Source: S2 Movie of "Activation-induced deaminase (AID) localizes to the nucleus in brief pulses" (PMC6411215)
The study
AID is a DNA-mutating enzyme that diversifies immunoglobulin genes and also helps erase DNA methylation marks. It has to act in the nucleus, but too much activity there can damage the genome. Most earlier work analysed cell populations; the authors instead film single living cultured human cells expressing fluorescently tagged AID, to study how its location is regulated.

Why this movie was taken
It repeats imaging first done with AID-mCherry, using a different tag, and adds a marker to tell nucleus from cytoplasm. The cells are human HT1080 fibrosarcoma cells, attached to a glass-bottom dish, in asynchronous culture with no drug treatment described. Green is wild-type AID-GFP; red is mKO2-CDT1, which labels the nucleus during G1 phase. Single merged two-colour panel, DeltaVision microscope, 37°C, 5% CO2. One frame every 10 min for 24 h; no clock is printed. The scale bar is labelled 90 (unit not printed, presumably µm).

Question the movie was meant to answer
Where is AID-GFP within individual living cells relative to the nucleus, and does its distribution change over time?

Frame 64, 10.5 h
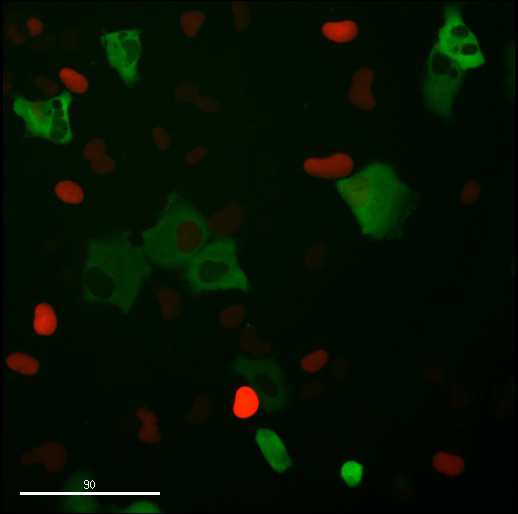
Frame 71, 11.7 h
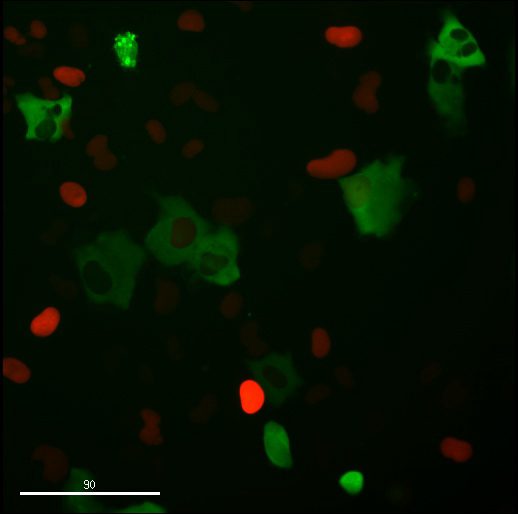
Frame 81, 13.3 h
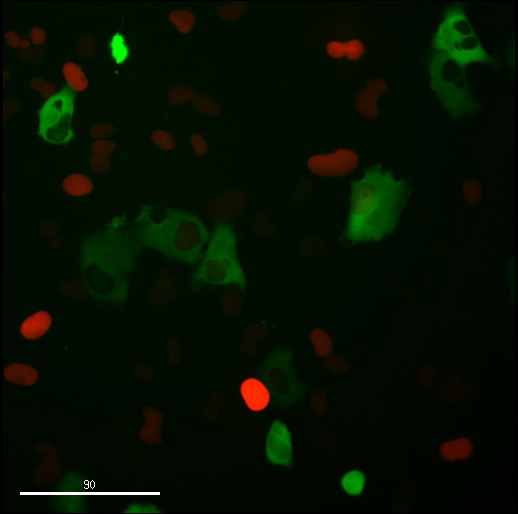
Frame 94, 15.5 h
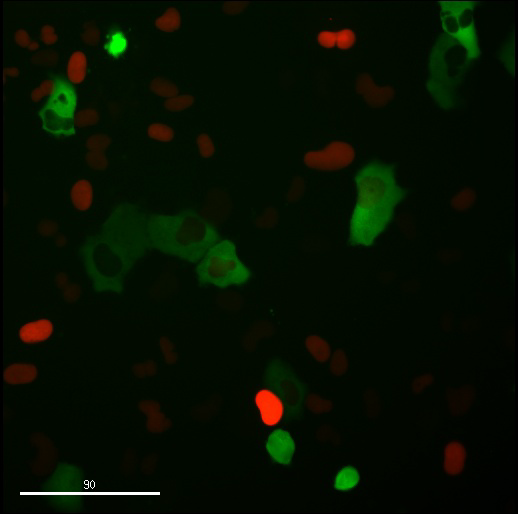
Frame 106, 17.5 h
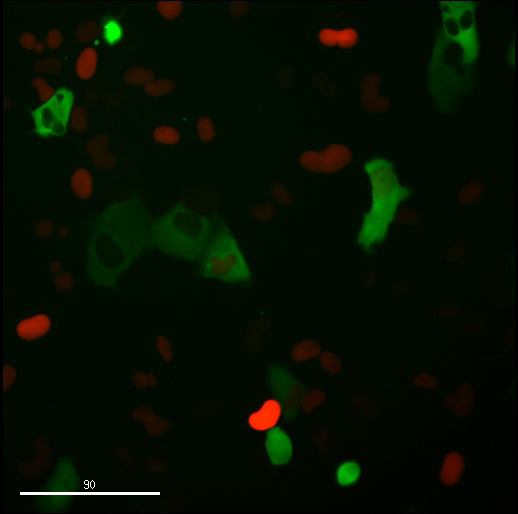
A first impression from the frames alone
An AID-expressing nucleus turns patchy, re-forms as lobed and switches on CDT1 without dividing. Seen: the nucleus is smooth, AID-poor and almost CDT1-free until about 9.5-10 h. As the cell contracts at 10-12 h the nucleus becomes patchy with some AID, then emerges lobed and increasingly CDT1-positive to 24 h, with only one cell. Inference: this could be return to a G1-like state without cytokinesis (mitotic slippage, failed division or endocycling), in which case the patchy phase would be the movie's one candidate for AID during envelope breakdown. Slow CDT1 build-up in an ordinary G1 cell with a folded nucleus is the main alternative. The contraction is slow and rounding incomplete, which weakens mitosis.

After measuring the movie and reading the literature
G1 marker switches on without cell division
Two cells carrying the DNA-mutating enzyme AID, out of roughly a dozen in one movie, turned on a marker of the pre-replication (G1) phase after 13-16 dim hours without dividing and without a visible break-up of the nucleus; this resembles the known shortcut of skipping mitosis, but DNA content and the role of AID were not tested.

The tests that would settle this, DNA content, Geminin, a chromatin or lamin marker and an AID-negative control, are absent from the movie. What follows is a marker sequence in two cells.

mKO2-CDT1 should light a nucleus in G1, vanish in S/G2 and return after mitosis. The first reader saw one AID-GFP cell whose CDT1 returned without division and suspected a failed mitosis with envelope breakdown.

The return is real. In this cell nuclear red stays near 4-6 units until about 12.8 h, then climbs to 49 by 24 h, while red around the nucleus stays near background. No daughter appears. The nucleus goes from a smooth oval to a bilobed body of smaller projected area around frames 68-85.

The breakdown is not seen. The dark outline is visible in every consecutive frame from 58 to 89. In S1 a dividing AID-mCherry cell loses that outline for about three frames, its contrast score dropping from 0.37 to below zero; here it weakens but stays at 0.19 or more through frame 83. It reaches zero at frame 100, where the CDT1 marker is nonetheless enclosed in one compact nucleus. So this is not a candidate for AID access during mitosis. The patchiness is weak, precedes the contraction, and may be folds or out-of-focus cytoplasm.

A second, dim AID-GFP cell stays near background for 15.5 h, then its single nucleus turns red without a visible division. That makes 2 of about 12 AID-GFP cells in S2 (by eye); S3 gave none.

The best reading is a direct switch to a G1-like state in a closed nucleus, mitosis bypass (about 0.45). It is well known: etoposide-treated FUCCI cells do it and become 4C, as do cells with G2 damage or excess cyclin E. Several measurements weaken it. The nucleus shrinks in projection. The early fall in red is shared by 20 of 26 red nuclei and may be bleaching. The rises are steeper than in nearly all late-appearing neighbours. A 2N G1 cell with late reporter expression, or a stressed contracting cell, remains almost as likely together. A role for AID is only suggested by the paper's AID-P53 link and by harm from nuclear AID in S-G2/M.

The paper uses CDT1 only as a nuclear marker and cites S2 only for frames 2-5. Searches found no AID mitosis-bypass report. A modest lead: full FUCCI with H2B and DNA content, wild-type versus H56A AID, would decide it.

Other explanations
1) Mitotic slippage/failed cytokinesis (first reader): needs envelope breakdown. Against: outline kept at frames 58-89 and reporter never leaves the nucleus, while AID+ mitoses in S1 lose the outline for about 3 frames. For: A's outline contrast weakens from frame 70. About 0.07.
2) Ordinary 2N G1 or quiescent cell with a folded nucleus and late reporter build-up, or changed expression of a transfected reporter. For: no DNA content; Methods passages do not say how mKO2-CDT1 was introduced; nuclear area falls; early decline may be bleaching; rise steeper than in neighbours. Against: near background for at least 12.8 and 15.5 h before a sustained rise. About 0.3.
3) Stress or pre-death change (reduced proteolysis, contraction). For: both cells contract or narrow around the rise, and another AID-GFP cell in the field (top left) condenses at 11-12 h. Against: area x mean rises about 8-fold in A; both still attached, elongated and not blebbing at 24 h. About 0.15.
4) Optical artefact (bleed-through, overlying nucleus, focus, display): red fills the same lobed shape as the green hole and moves with it for about 10 h; peri-nuclear red is flat. Under 0.03 for the CDT1 rise in A; focus is a likely cause of much of the 'patchy AID'.

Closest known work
Nearest: PMC3277280 (opened at passages): etoposide-treated NMuMG/Fucci2 nuclei turn green to red with no division, envelope breakdown or condensation, and are 4C. Same: CDT1 marker returns in a closed nucleus. Differs: drug; Geminin and DNA content measured.
PMC7619399 (opened at passages): cyclin E drives p53/p21-dependent mitotic bypass in U2OS; no leakage of FUCCI markers from the nucleus.
PMC12316910 (opened at passages): G2 DNA damage collapses RPE1 FUCCI cells to tetraploid G1 via p21 without envelope breakdown.
PMC4565580 (opened at passages; same laboratory): nuclear AID tolerated in G1, harms viability in S-G2/M in Ramos cells; no bypass in passages read.
PMC3748023 (abstract only): APOBEC3A causes DNA breaks and G1 arrest. PMC5418196 (abstract only): cell-cycle exit from G2 after damage.
Left as new: only that two undrugged AID-GFP HT1080 cells show this marker sequence. Searches for AID with polyploidy, bypass or tetraploidy found no matching report.

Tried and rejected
Threshold segmentation leaked into background, replaced by seeded watershed; its area/solidity at frames 75-85 discarded. Red-track list cannot test division-free rises in AID-negative cells because their mothers are dark. S3 track at x480,y320 with rising green and red rejected as overlap with another red nucleus. Hole score for B after frame 104 (negative) judged unreliable, but reported. Early red decline dropped as evidence of G1 exit, since 20 of 26 start tracks also fall. I do not claim that AID-GFP cells in S2 fail to divide: sampled by eye every 10 frames, not scored.

